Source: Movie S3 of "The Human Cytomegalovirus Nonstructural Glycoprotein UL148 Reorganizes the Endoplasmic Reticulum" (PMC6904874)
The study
UL148 is a viral glycoprotein that resides in the endoplasmic reticulum (ER) and was already known to activate the unfolded protein response. The authors study UL148 and the ER in infected cells and in uninfected cells made to express UL148 alone, and test drugs that block stress signalling.

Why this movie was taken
It is the vehicle control (0.01% DMSO, no active drug) for companion movies with ISRIB, an inhibitor of the integrated stress response, or GSK2606414, an inhibitor of the kinase PERK. The cells are uninfected ARPE-19 human retinal pigment epithelial cells (i148GFP) that make UL148 fused to green fluorescent protein when doxycycline (100 ng/ml) is added. Green is UL148-GFP, the only marker; there is no nuclear or separate ER marker. Single panel, live imaging with a 60x objective. The caption gives 2 to 19 h after doxycycline; the printed clock runs from about 2:02 to 18:02 (h:min) in the usable frames. Scale bar 50 µm.

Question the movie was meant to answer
Without active inhibitor, how do the amount and distribution of UL148-GFP within cells behave over the hours after its expression is switched on?

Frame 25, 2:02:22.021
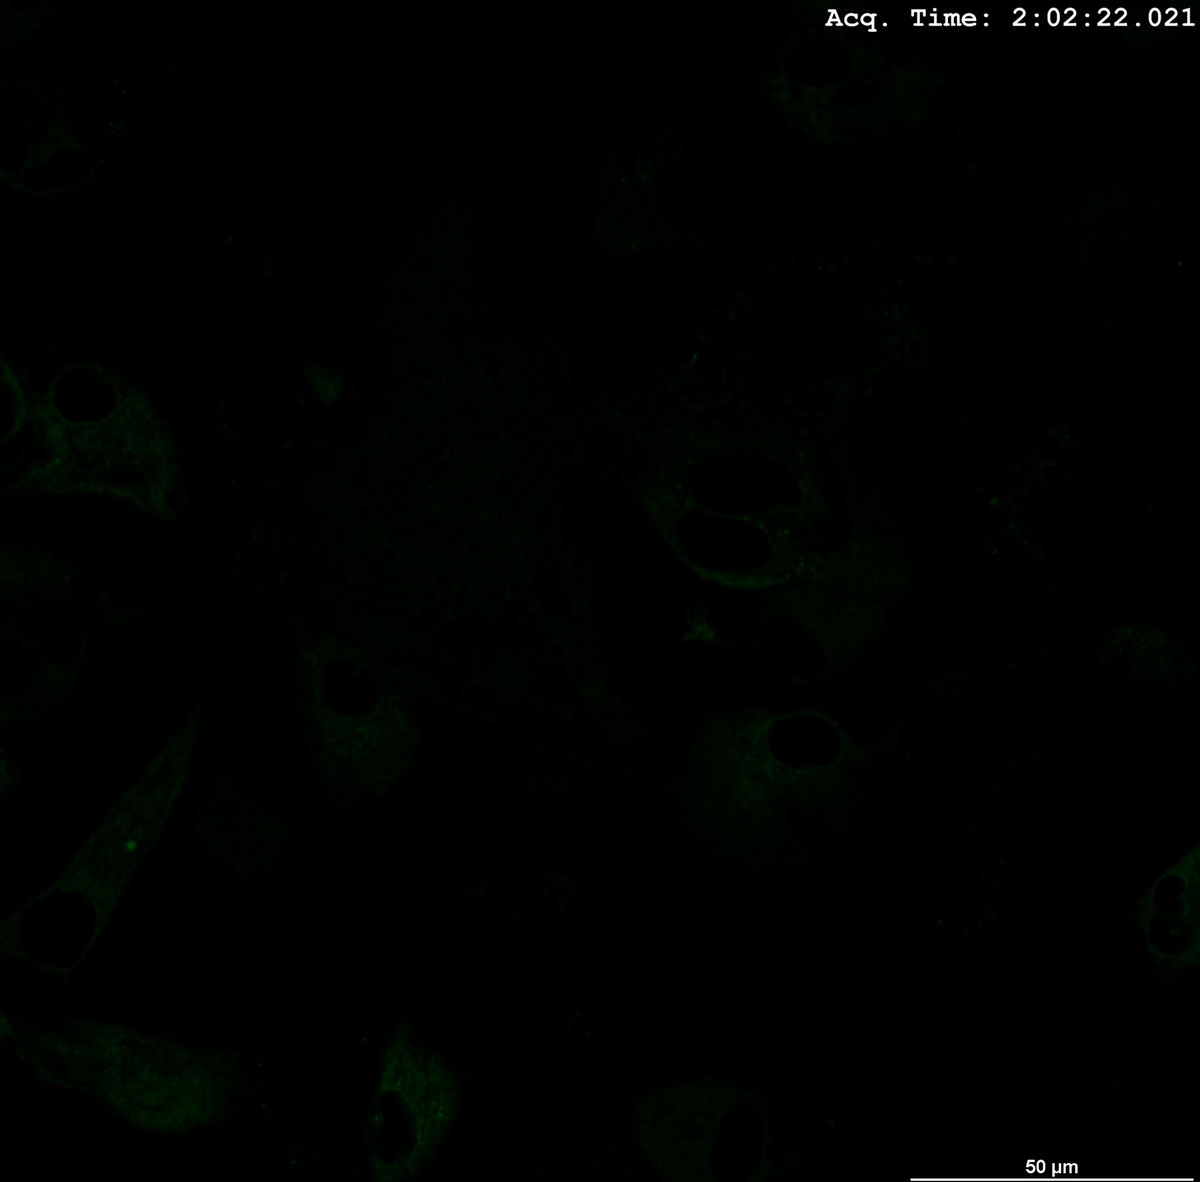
These ARPE-19 epithelial cells carry a doxycycline-switched gene for UL148-GFP, a viral membrane glycoprotein. Ribosomes on the rough ER insert it into the membrane as it is made, and chaperones help it fold. ER-resident proteins normally spread through one continuous network of sheets and tubules that includes the nuclear envelope. When folding demand exceeds capacity, sensors such as PERK slow translation, and the unfolded protein response expands folding and degradation capacity. UL148 is known to trigger this response, so the movie asks how its amount and location change as it accumulates with stress signalling left uninhibited.

By clock 2:02 (probably about four hours after doxycycline, if the acquisition clock started at the caption's two-hour mark), the cells have only begun to make UL148-GFP, and the signal is nearly invisible as recorded. It already has an ER-like distribution, outlining dark nuclei, densest in the cytoplasm beside them and thinning toward the periphery. Most of it looks diffuse or finely reticular, without large bodies. Levels differ widely between neighbours, probably reflecting unequal induction or transgene activity. Small puncta surround nuclei in the dimmest cells. Similar puncta were there at 0:02, before any ER signal, so most are probably autofluorescent lysosomes or lipofuscin rather than early UL148 foci. GFP reports only UL148, so the stress response itself is not visible.

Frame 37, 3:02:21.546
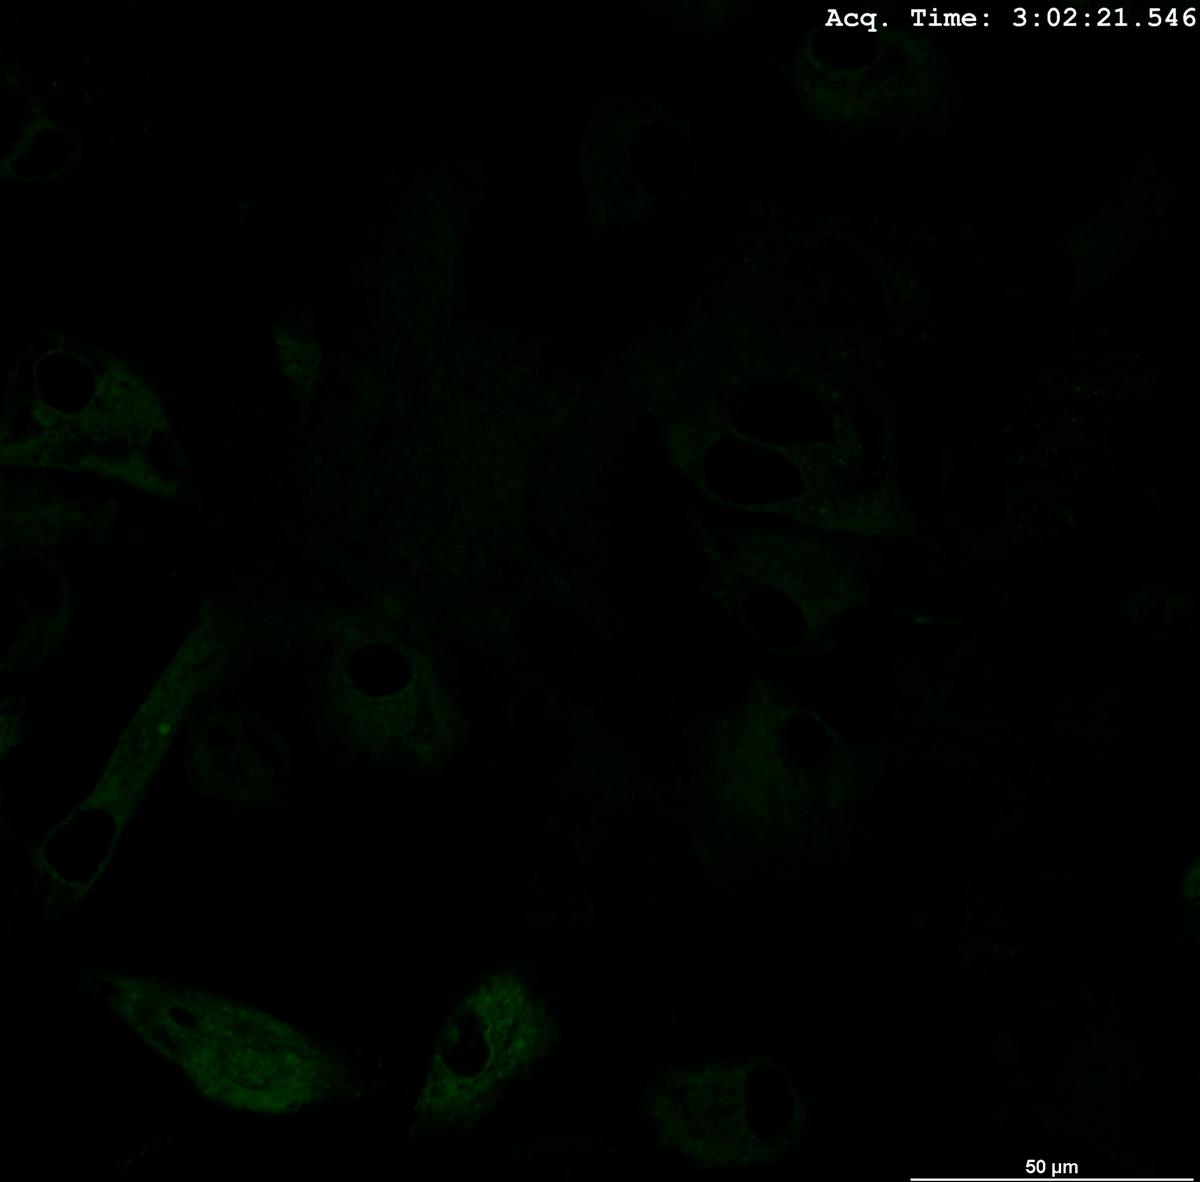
The cells are now making UL148-GFP faster than they lose it: signal across the field roughly doubles in this hour, most strongly in the neighbours that were already ahead. Doxycycline-induced mRNA is probably still accumulating, and GFP matures with a delay, so the signal lags behind synthesis. Weak expressers also come into view as faint ER-like areas, suggesting slower or later induction rather than a complete failure to respond.

The new protein fills the existing ER: the cytoplasmic reticulum brightens and the nuclear envelope becomes a clearer rim in several cells, including the elongated one. UL148 therefore still seems to spread through a continuous network, with no general gathering into large bodies. The elongated cell's single bright spot travels with the cytoplasm but gains nothing: its contrast drops by about a quarter while the ER around it nearly doubles. That spot was already bright at 0:57, when the ER was barely labelled. Puncta in dim cells do not rise in step with the ER either. Both facts favour autofluorescent lysosomes or lipofuscin over growing UL148 foci, without proving it.

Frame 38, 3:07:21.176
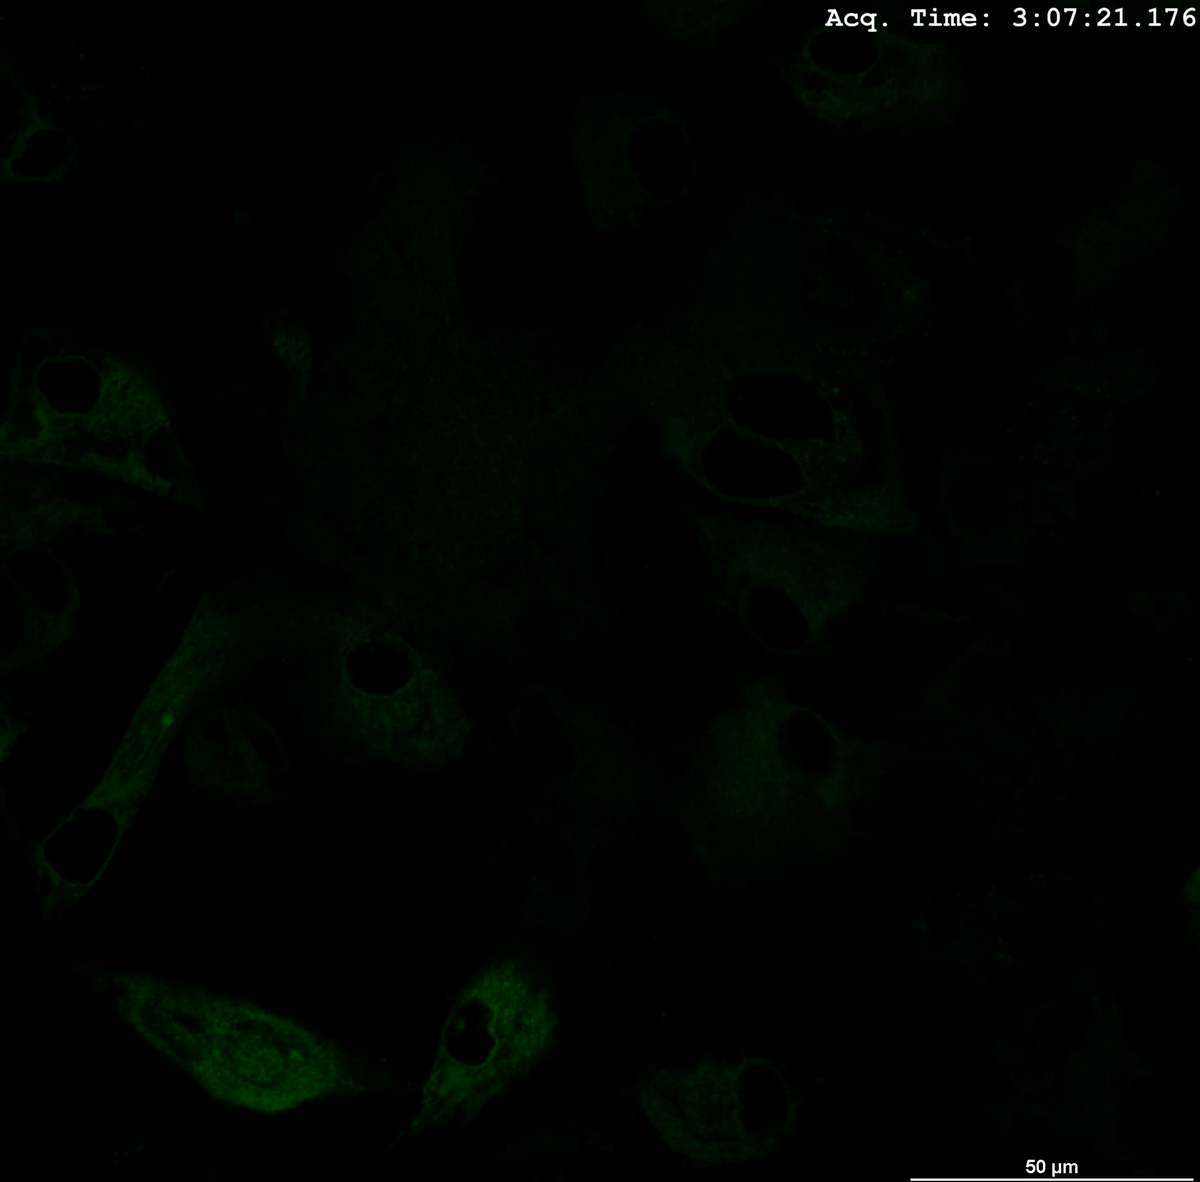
Five minutes is short compared with the hour-long build-up, and the cells keep UL148-GFP in the same place: spread through the ER and continuous with the nuclear envelope. Any rise in amount is too small to separate from a slight focus change. The strongest expressers, the spindle-shaped cell and its compact neighbour, look a little brighter and their reticulum crisper, and the compact cell's indented nuclear rim is sharper.

That cell also shows a small UL148-positive ring within its otherwise dark nucleus, where a vaguer patch lay before. This is probably an infolding of the nuclear envelope cut in cross-section, since a membrane glycoprotein of the ER would reach such folds but not the nucleoplasm. The elongated cell's single bright spot keeps its size and position, so it is a stable body over minutes, and its identity remains open. No cell shows UL148 leaving the reticulum for new, larger bodies.

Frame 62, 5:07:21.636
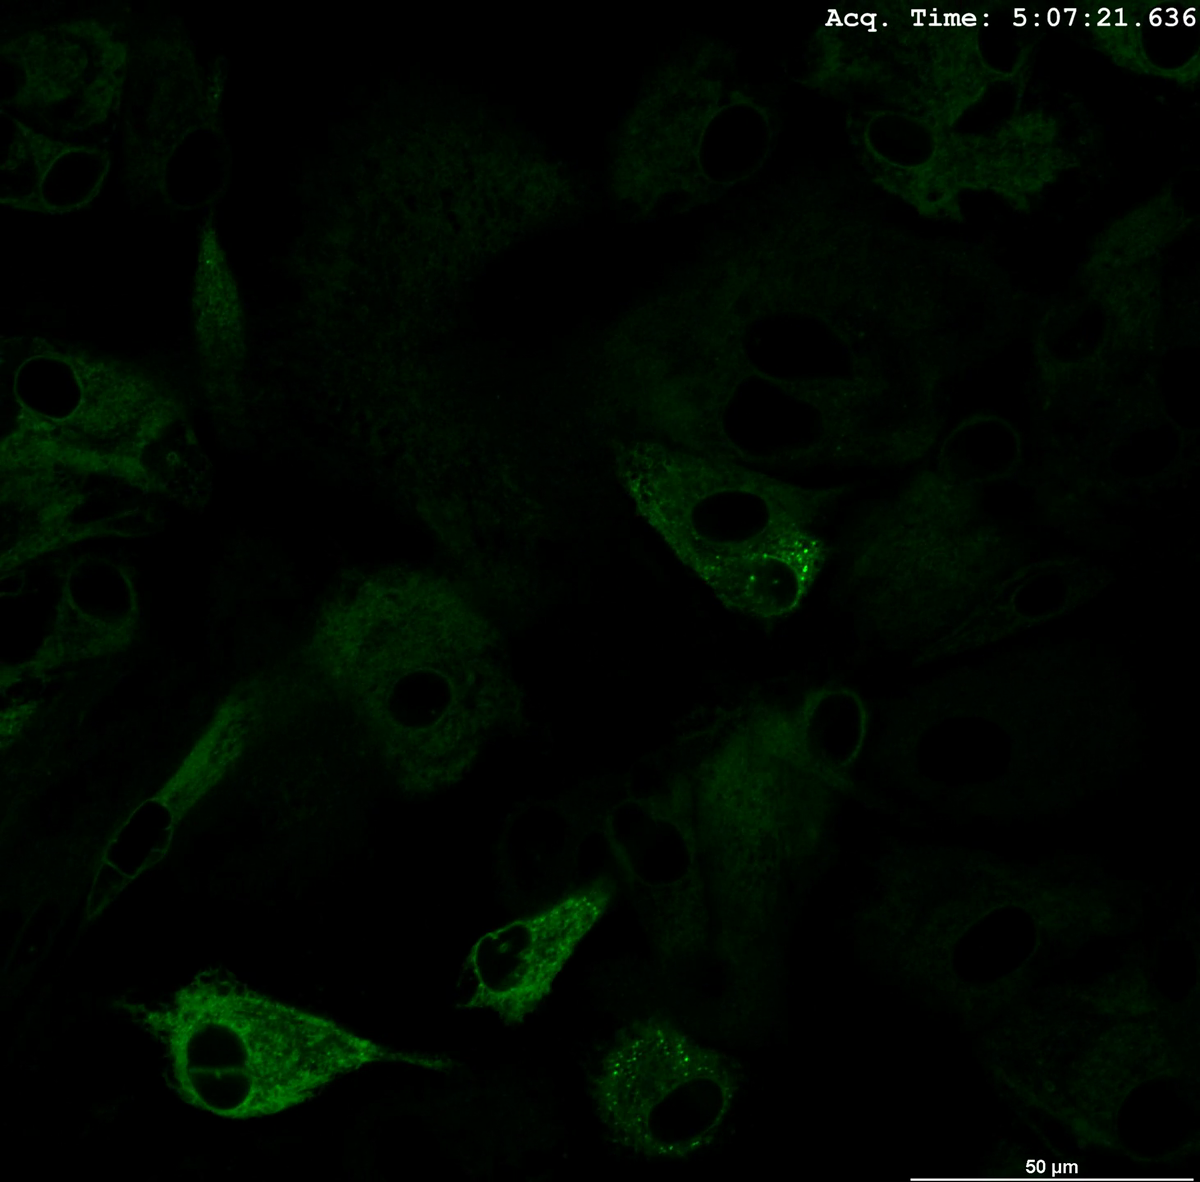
Some cells now begin concentrating UL148-GFP into many small bodies while its total amount keeps rising, so the protein no longer just fills the ER evenly. A brighter cell slides across a dim, reticular neighbour below the paired dark nuclei at about 3:42 and is granular by 4:07 to 4:27; its own nucleus comes into view from 4:47, while the neighbour it overlaps stays reticular. The rounded cell at the lower edge follows near 4:27 to 4:37, and the compact cell gains a few puncta by 5:07. New puncta appearing during accumulation are hard to explain by pre-existing autofluorescence, so most are probably UL148 itself.

Abundance alone does not set the timing: the bright spindle cell is still reticular when the dimmer rounded cell is punctate. Local crowding, folding state or UL148 self-association may matter more. The puncta could be dense ER subdomains, aggregates or vesicles heading for degradation; without an ER marker these remain unresolved. Reticulum and nuclear rims persist alongside them, so redistribution is partial.

UL148-positive bands cross the compact cell's nucleus from about 4:37 to 4:57 and the spindle cell's nucleus from 4:37 onward. They are probably envelope folds.

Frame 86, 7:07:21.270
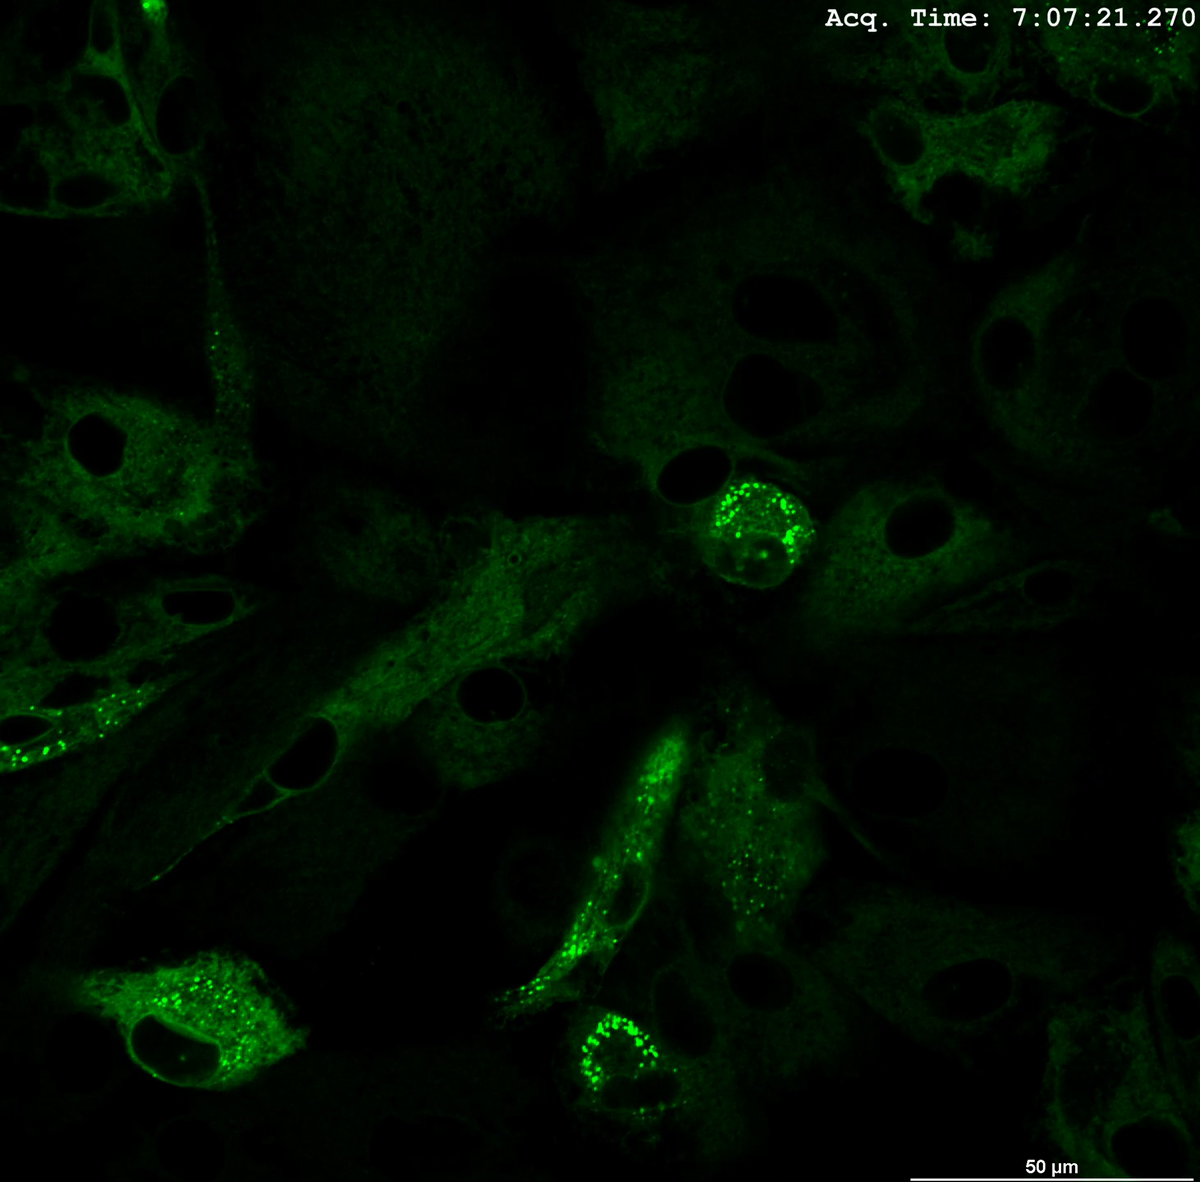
The cells are now moving UL148-GFP out of the reticulum into bodies that enlarge and brighten over these two hours. In the rounded cell at the lower edge, scattered puncta become fewer-looking, larger bodies that ring a UL148-poor area beside the nucleus, while the reticulum outside the ring fades. The ringed area may be the Golgi and centrosome region, which would exclude ER. Cell rounding should concentrate ER signal, so the fading suggests that bodies capture UL148 by coalescence or recruitment; degradation of the remaining pool could contribute.

Other cells follow at their own pace: the spindle and compact cells gain prominent puncta from about 5:47 to 6:07 but keep visible reticulum, and a broad, dimmer neighbour becomes punctate later. The elongated cell remains reticular, so expression level still does not set timing alone.

The early punctate cell rounds up and draws away from the dim neighbour it overlapped, which stays reticular around its own larger nucleus. The punctate cell keeps an intact nucleus containing small UL148 spots, arguing against mitosis. The spindle cell's nuclear line disappears by about 6:07, compatible with a fold unfolding or leaving focus. The compact cell stretches into a narrow shape.

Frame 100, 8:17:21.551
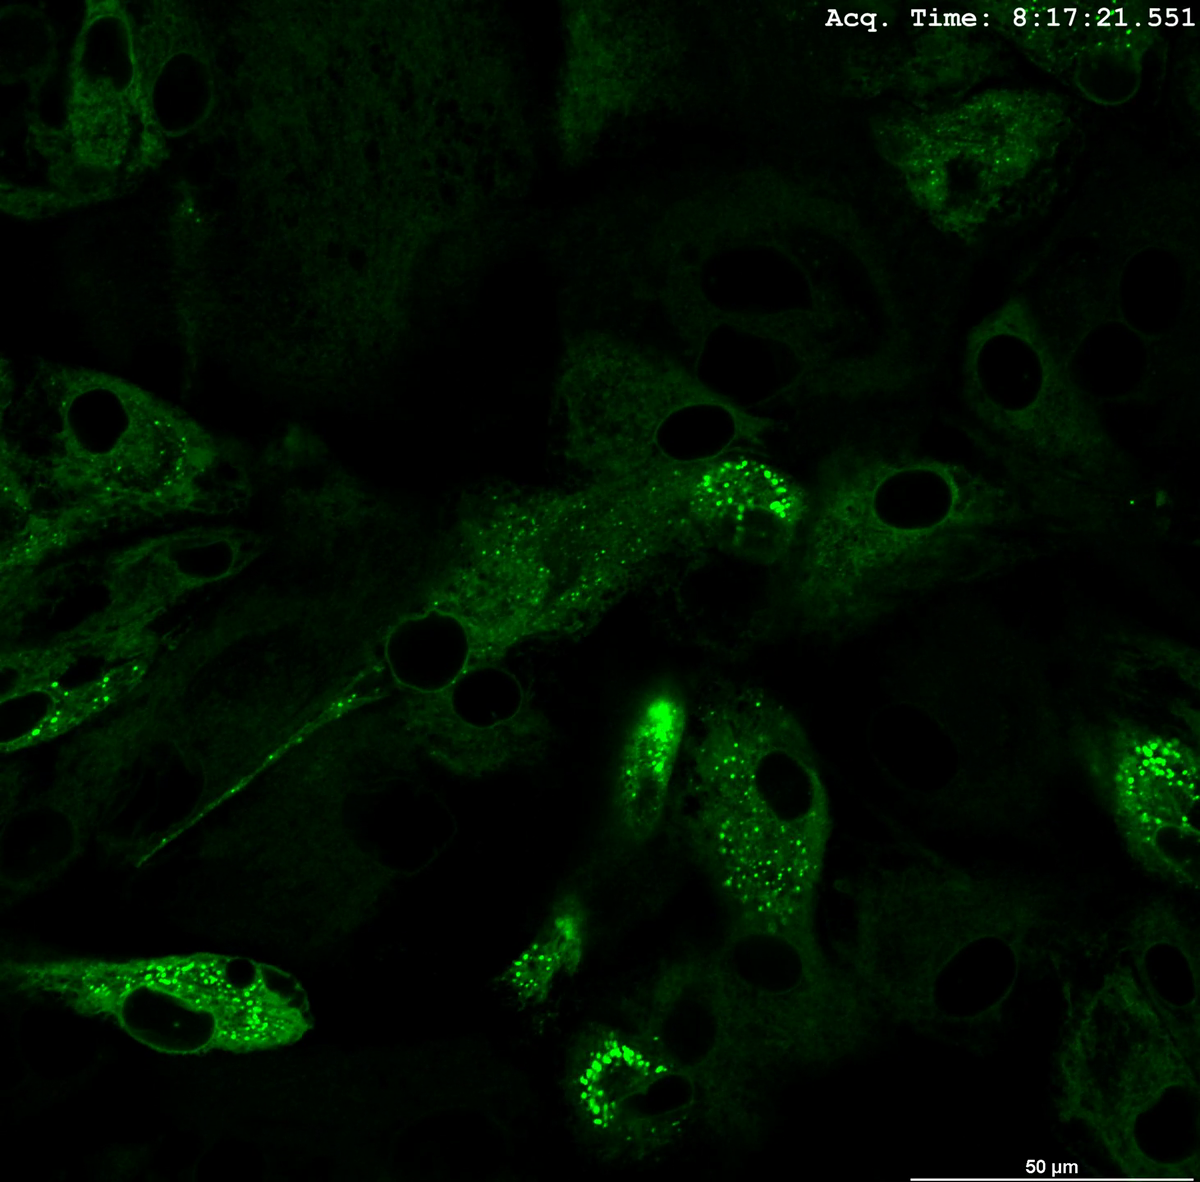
The switch from reticulum to bodies now spreads to cells that had lagged, so the delay was not resistance. The elongated cell, still mainly reticular at 7:07, shows scattered puncta by about 7:42 and more by 8:17, including a string along its thin process. The broad neighbour's puncta become larger and brighter, and a cell near the top and another at the left edge turn granular. A cell entering at the right edge from about 7:27 already carries bodies, which multiply beside its nucleus. UL148 probably begins to cluster locally at many ER sites once some cell-specific threshold is passed, then clusters grow by recruitment or fusion.

Conversion remains incomplete: the elongated cell keeps a labelled nuclear rim, and several weak expressers stay reticular. The spindle cell at the lower left enlarges its bodies within still-bright ER, while the rounded cell's stay ringed beside its nucleus, suggesting that bodies persist for at least an hour.

The spindle cell also gains UL148-free, vacuole-like spaces from about 7:32; their origin is unclear. The once-compact cell, now stretched and narrow, fades in the middle between two bright ends, more likely thinning or leaving focus than selective UL148 loss.

